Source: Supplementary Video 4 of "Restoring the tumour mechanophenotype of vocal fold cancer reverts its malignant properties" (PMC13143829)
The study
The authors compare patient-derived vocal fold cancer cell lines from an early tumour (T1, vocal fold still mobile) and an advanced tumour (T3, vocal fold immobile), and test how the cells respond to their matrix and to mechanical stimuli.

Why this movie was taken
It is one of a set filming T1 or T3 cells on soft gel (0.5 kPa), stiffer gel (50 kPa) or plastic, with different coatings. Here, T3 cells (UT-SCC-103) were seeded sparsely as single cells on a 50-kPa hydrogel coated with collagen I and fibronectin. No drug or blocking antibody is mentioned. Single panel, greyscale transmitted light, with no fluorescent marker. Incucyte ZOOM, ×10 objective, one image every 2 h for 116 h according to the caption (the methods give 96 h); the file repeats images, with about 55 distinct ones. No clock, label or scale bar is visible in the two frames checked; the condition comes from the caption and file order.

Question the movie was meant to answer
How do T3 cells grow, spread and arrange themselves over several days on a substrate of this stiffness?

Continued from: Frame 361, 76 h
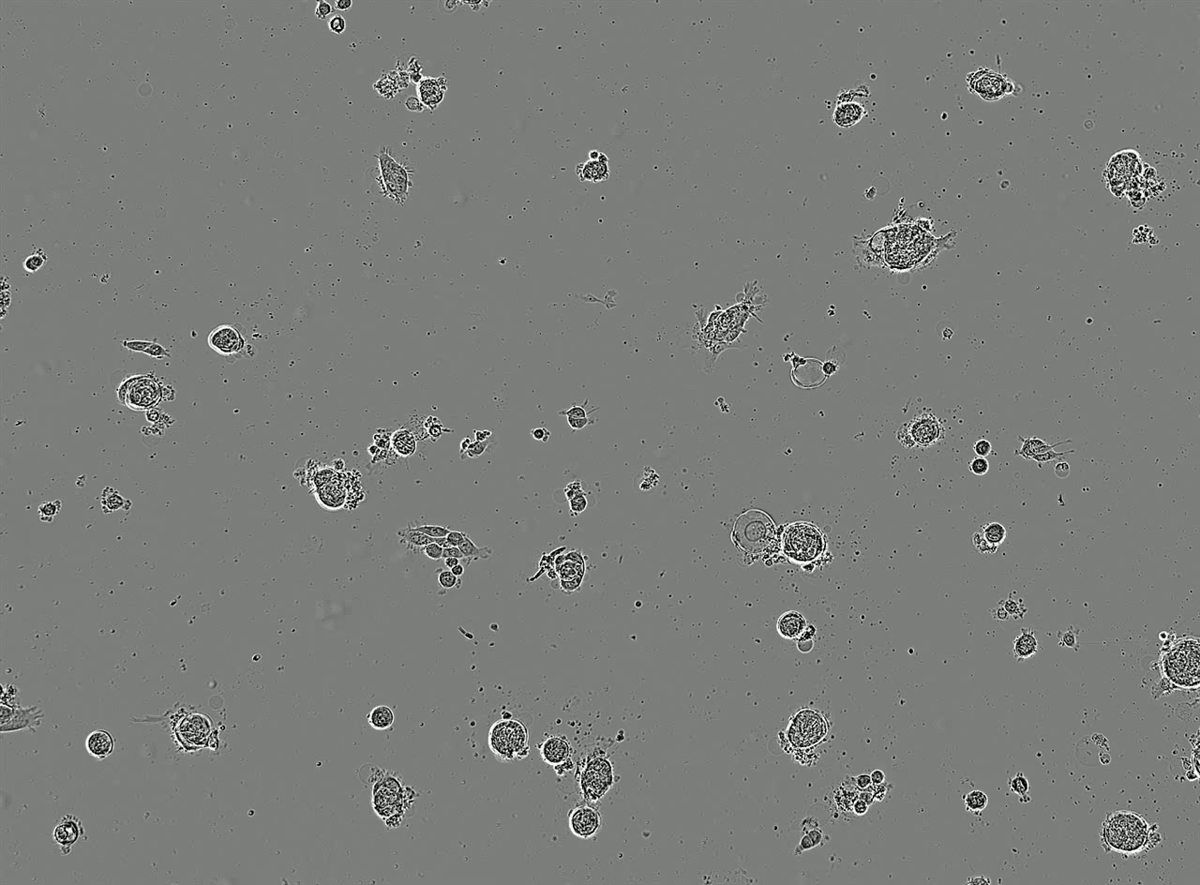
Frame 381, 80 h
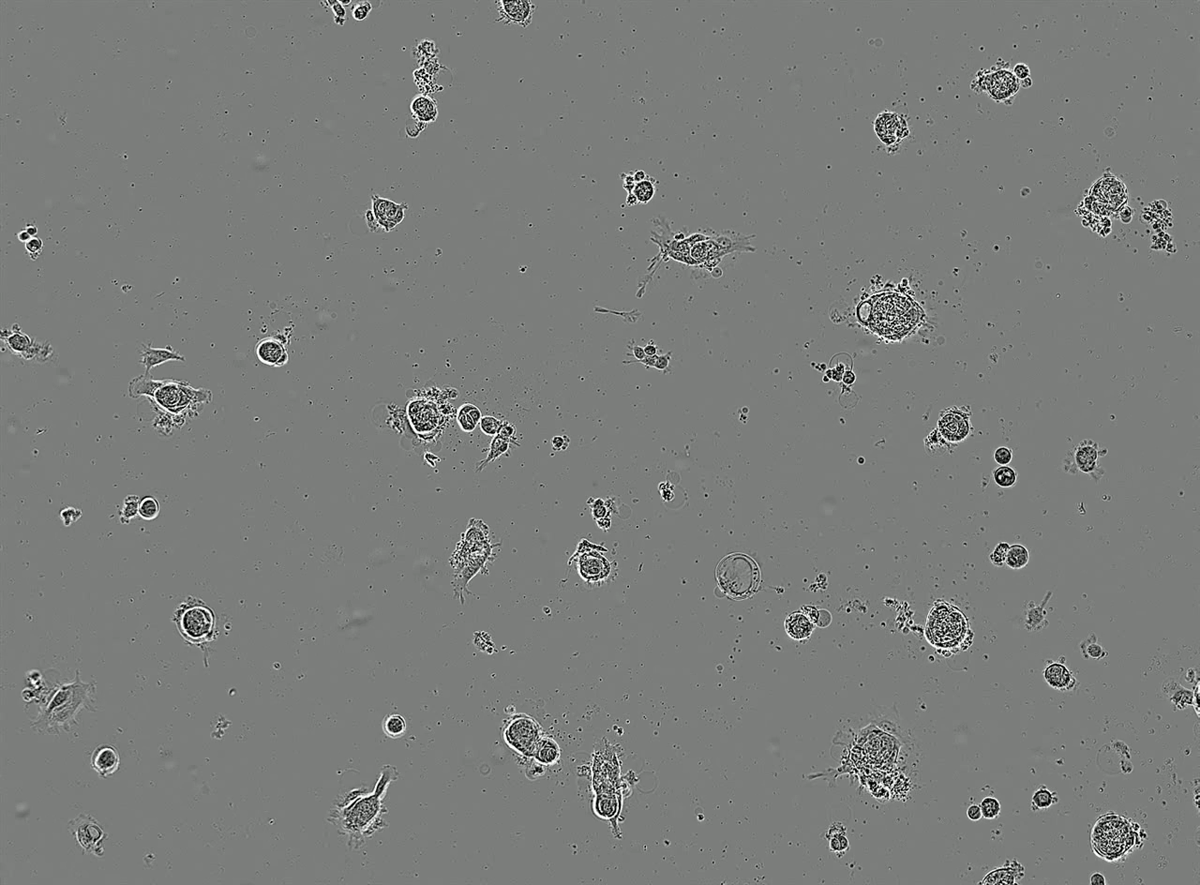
The T3 aggregates are now moving apart as readily as they join, so attachment, contraction and cohesion shift locally rather than settling into one state. The central ball crawls away from its balloon cell, leaving granular fragments along its path, which suggests weak cohesion with that cell and shedding of blebbing or dying material. The balloon survives alone, and its round inner body is replaced by partitions, then one large clear space, which favours vacuole remodelling over a live engulfed cell.

The upper-right aggregate withdraws its lamellae by 78 h and re-rounds, while the lower ball takes up or covers a neighbouring cluster and spreads abruptly between 78 and 80 h. A tailed group at lower left stretches into a spindle at 78 h, then recoils into a ball further along, consistent with front protrusion followed by rear release.

The lower balls described as unfused now pair up: two touch, and two form a column, so cohesion still builds larger units.

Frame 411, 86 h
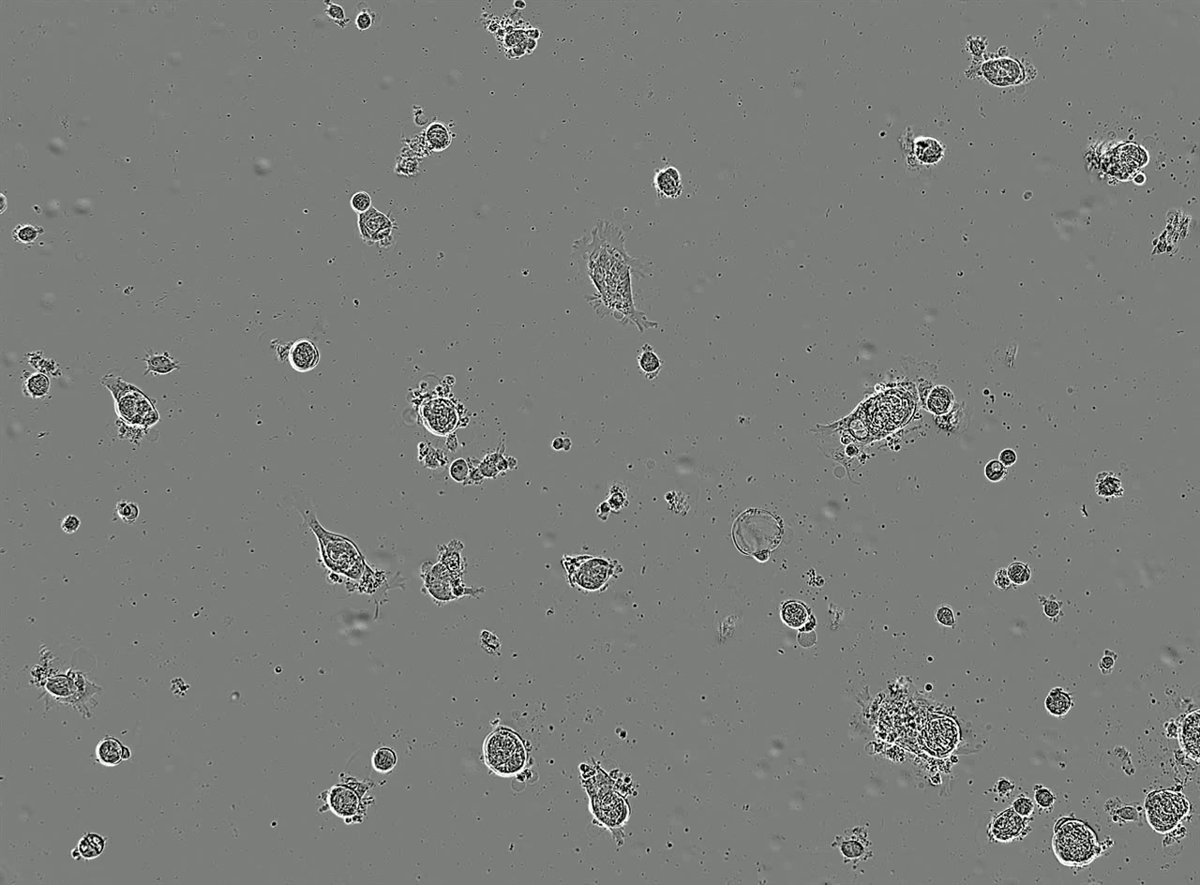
The T3 aggregates are still capturing neighbours, but a spread partner merges more slowly than two round ones. A smooth ball near the spread lower-right aggregate moves toward it, trailing a blunt process at 82 h. By 84 h it touches that aggregate, leaving a small rounded cell where the process had been, probably a rear cell whose matrix grip outlasted its cohesion. The spread aggregate, compact at 82 h, re-flattens by 84 h, and at 86 h the ball sits in its flank with its outline intact: adhesion has occurred, mixing has not. In contrast, two touching balls lower down become one oval by 82 h and a smooth sphere by 86 h, as shared cortical tension would predict.

The big upper aggregate polarises, extends a lamella and reaches another ball. A ball left of centre travels toward a neighbouring group, growing a long tail by 86 h, so traction persists. The balloon cell shifts position and keeps one large clear space with a small dense cap, still favouring a vacuole.

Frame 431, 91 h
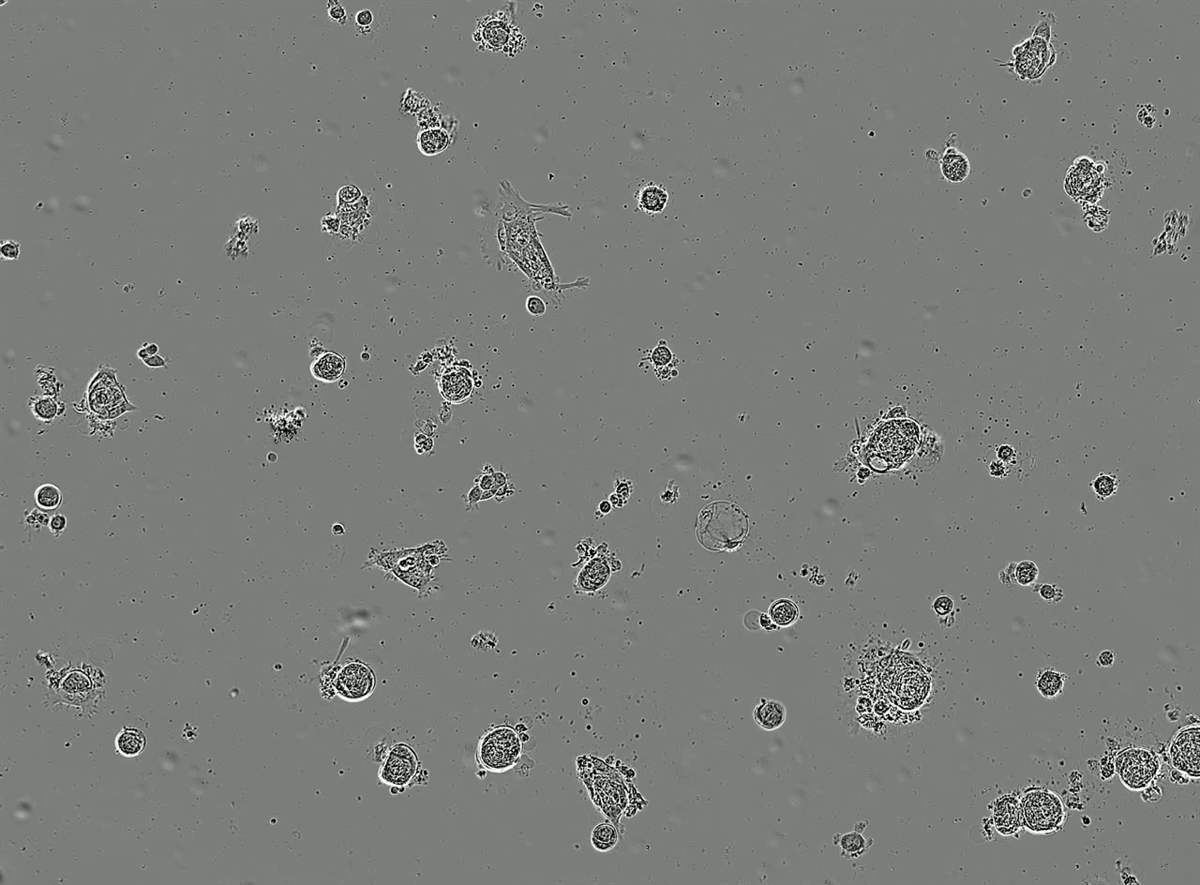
The T3 aggregates are still building larger units, but contact does not guarantee fusion. The big upper-right aggregate draws in the ball its lamella had reached: by 89 h they form one oval body, which compacts further by 91 h. Near the lower left, two balls touch by 89 h and form one oval by 91 h. In the spread lower aggregate, the captured ball keeps its outline while its host stretches between two pointed processes at 89 h and rounds up by 91 h, so its cohesive core probably resists mixing.

The tailed ball left of centre retracts its tail and crawls past its neighbour without joining, and that neighbour flattens into an island. The upper-central group also moves as a flat sheet, with long processes at 91 h, so integrin-based traction persists.

A smooth ball vanishes at lower left by 89 h and another appears on bare matrix by 91 h, again fitting detachment and resettling. The balloon cell's dense cap thins along its rim, suggesting that it was displaced cytoplasm.

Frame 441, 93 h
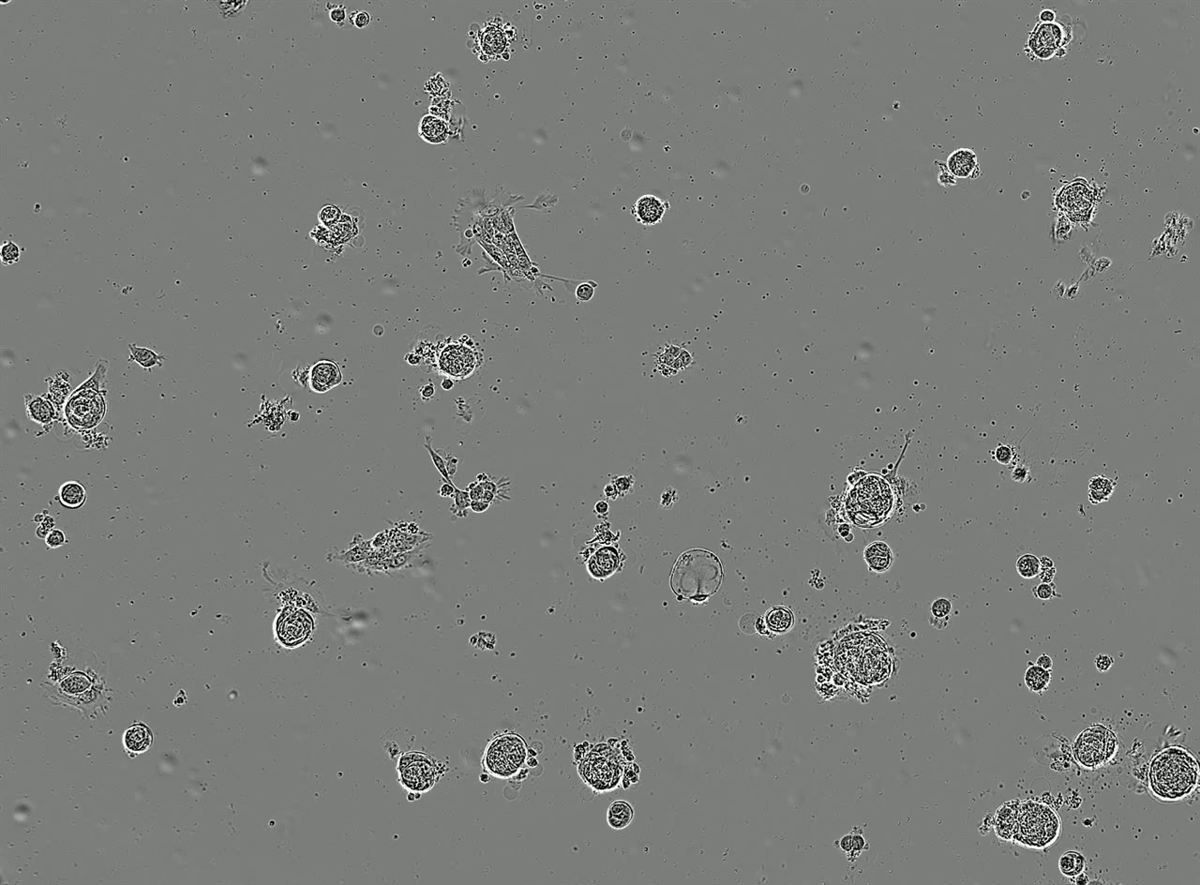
The T3 aggregates are now fusing more completely, including the one that seemed to resist mixing. In the large lower-right aggregate, the captured ball's separate outline is gone by 93 h and one broad round core remains, with granular cells still along its flank. The integration was therefore delayed rather than blocked, presumably while neighbouring cells rebuilt junctions under shared cortical tension. Further down, the touching pair also draws into one oval.

Contact can still fail: at the lower centre, a spiky group pulls into a ball and leaves the smaller ball it had been touching. The big upper-right aggregate moves down and trails a thin process, consistent with a rear adhesion that has yet to release.

A smooth ball disappears near the lower right and a similar one appears on matrix that was bare, again suggesting detachment and resettling. The balloon cell moves, and its dense material gathers into a basal cap with internal folds, so the thinning noted earlier was reversible.

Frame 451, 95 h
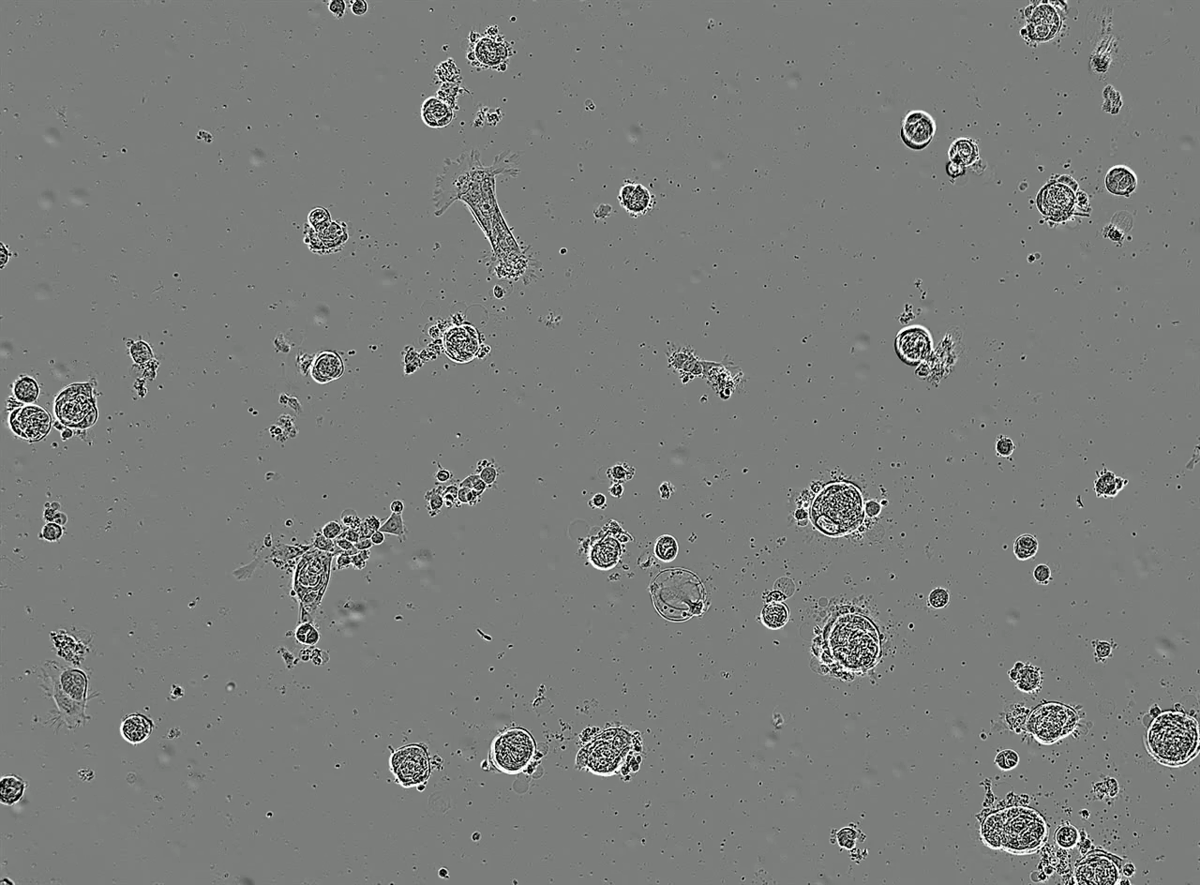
The T3 aggregates mostly round up in this interval, but a few keep strong traction. The big right-hand aggregate loses its trailing process and becomes nearly spherical, as expected once its rear adhesion releases. The large one below it draws most of its ragged flank into a smoother outline. A curved boundary shows inside it again, so the complete integration reported at 93 h was probably overcalled: the captured cells may share a surface without having mixed.

Left of centre, the tailed ball stretches, and a chain of small round cells linked to it replaces the flat island. The island probably lost matrix grip faster than cell–cell adhesion. In contrast, the upper-central group broadens a fan-shaped lamella at one end and loses the thin process to its small round neighbour.

Smooth balls disappear beside the big aggregate and elsewhere, while others appear on bare matrix at upper right, again fitting detachment and resettling. The balloon cell's dense material shifts to one side.

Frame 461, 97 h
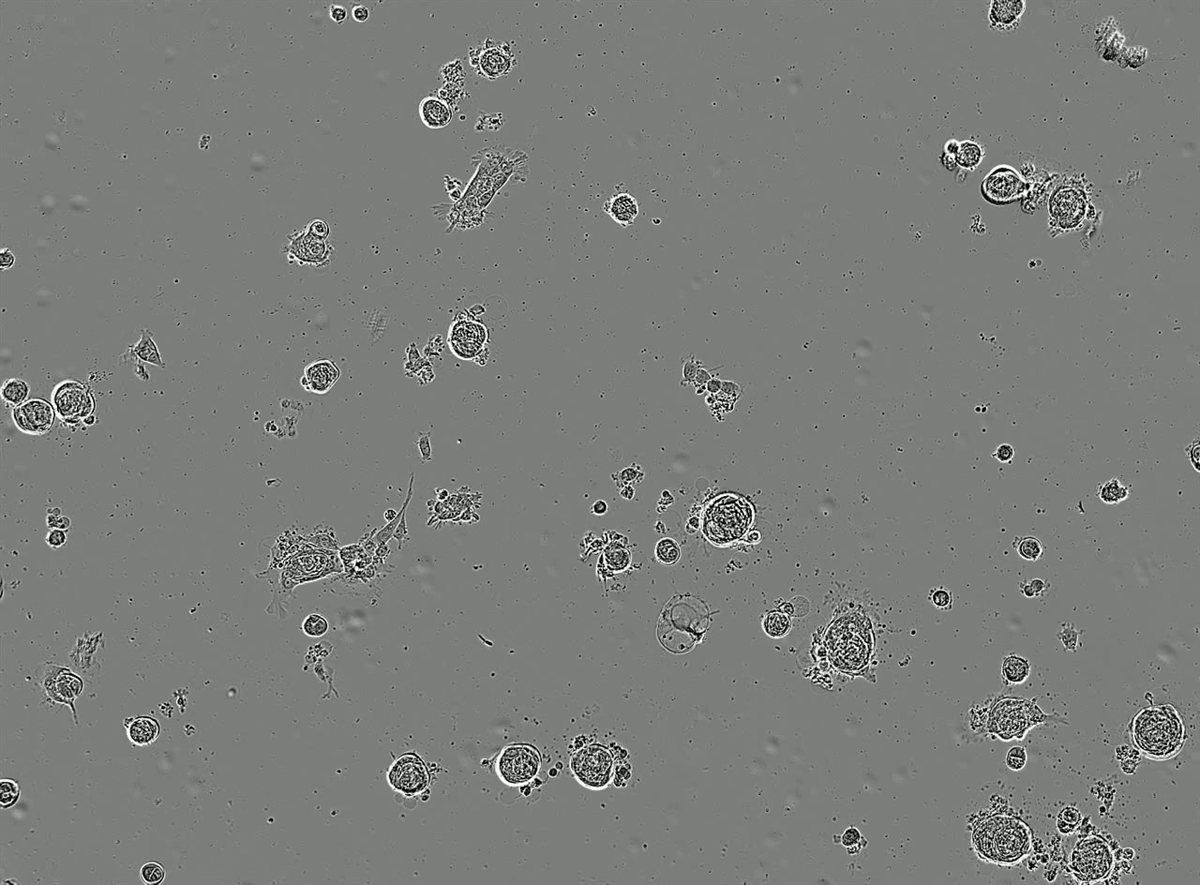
The T3 aggregates are switching state locally again, and the biggest change is recovery of matrix grip. Left of centre, the tailed ball and its chain of small round cells re-spread within 2 h into a flat, linked group with a long process, so the grip lost earlier was temporary. Near the centre, a small cluster lines up as a chain of distinct cells while a granular mass stays stuck to its flank. The granular part is therefore probably shed blebs or dying cells carried by living neighbours, rather than the same cells in another state.

Traction and rear release also continue. The upper-central group pulls its stalk in toward its fan end, and a lower-right aggregate polarises behind or ahead of one pointed process. The big right-hand ball travels well over its own width yet stays spherical with small cells on its flanks, suggesting weak attachment; crawling, rolling and drift cannot be separated.

At upper right, three smooth balls are missing from their places and one lies against a spreading aggregate, captured or resettled. The balloon cell persists, its dense material drawn into a strand between internal compartments.

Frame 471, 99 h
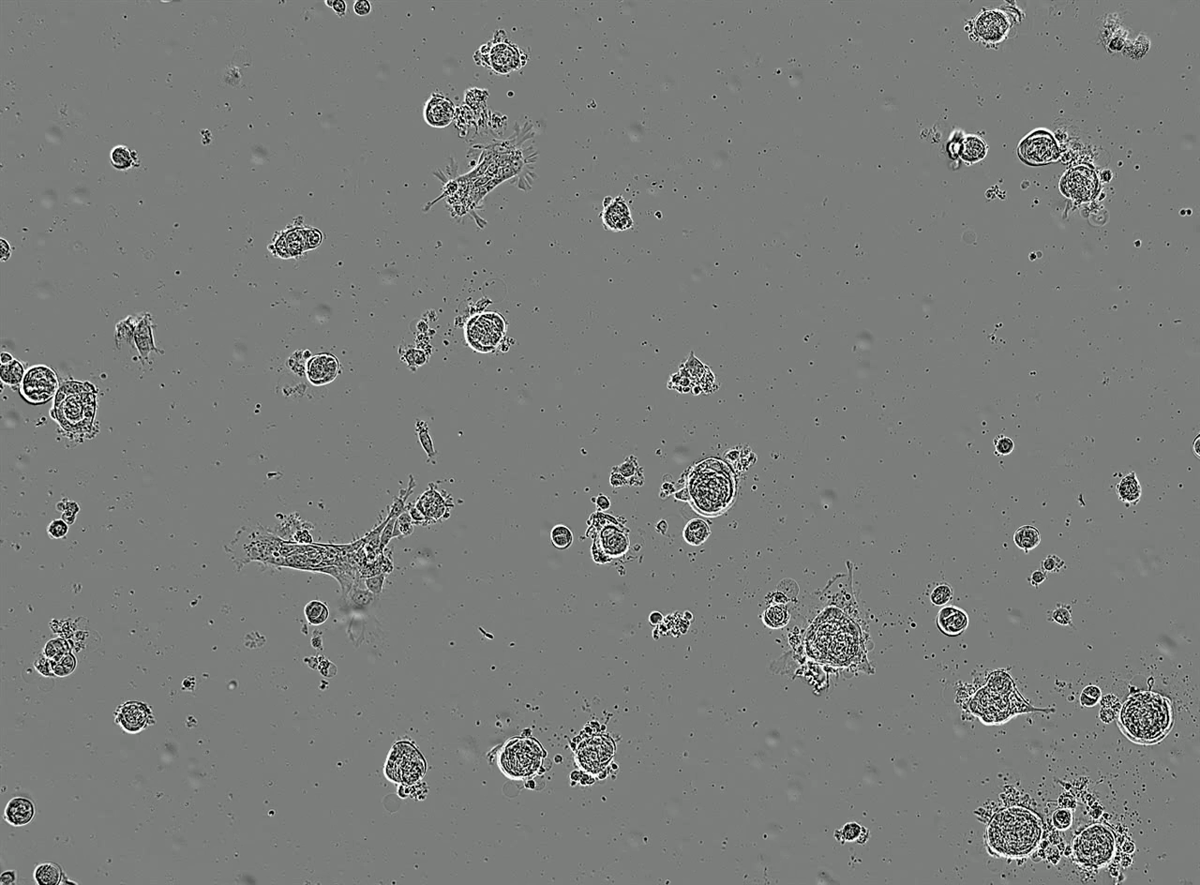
The T3 cells show their strongest matrix traction left of centre, where the re-spread group stretches into a thin, three-armed sheet of distinct, joined cells. The granular cluster beside its long process compacts and now touches that arm, so spreading can also recruit neighbours. The upper-central group bears fine radial processes at both ends, probably adhesive extensions or retraction fibres. At the far left, one round aggregate flattens while its touching partner stays round, so grip is set locally even between neighbours.

Other aggregates contract: the spreading one at upper right rounds up beside its ball without fusing. Near the centre, the chain of distinct cells draws up against its granular mass, leaving one clear cell at the tip; blebbing and overlap with dying material look alike there. In the pointed lower-right aggregate, a rounded mass now sits within the outline, probably the ball formerly just above it.

The balloon cell is gone; a granular cluster with small round bodies lies near its site. Rupture or collapse is likeliest, which would suggest that its long-lived vacuole ended in death, but emptying or displacement remains possible.

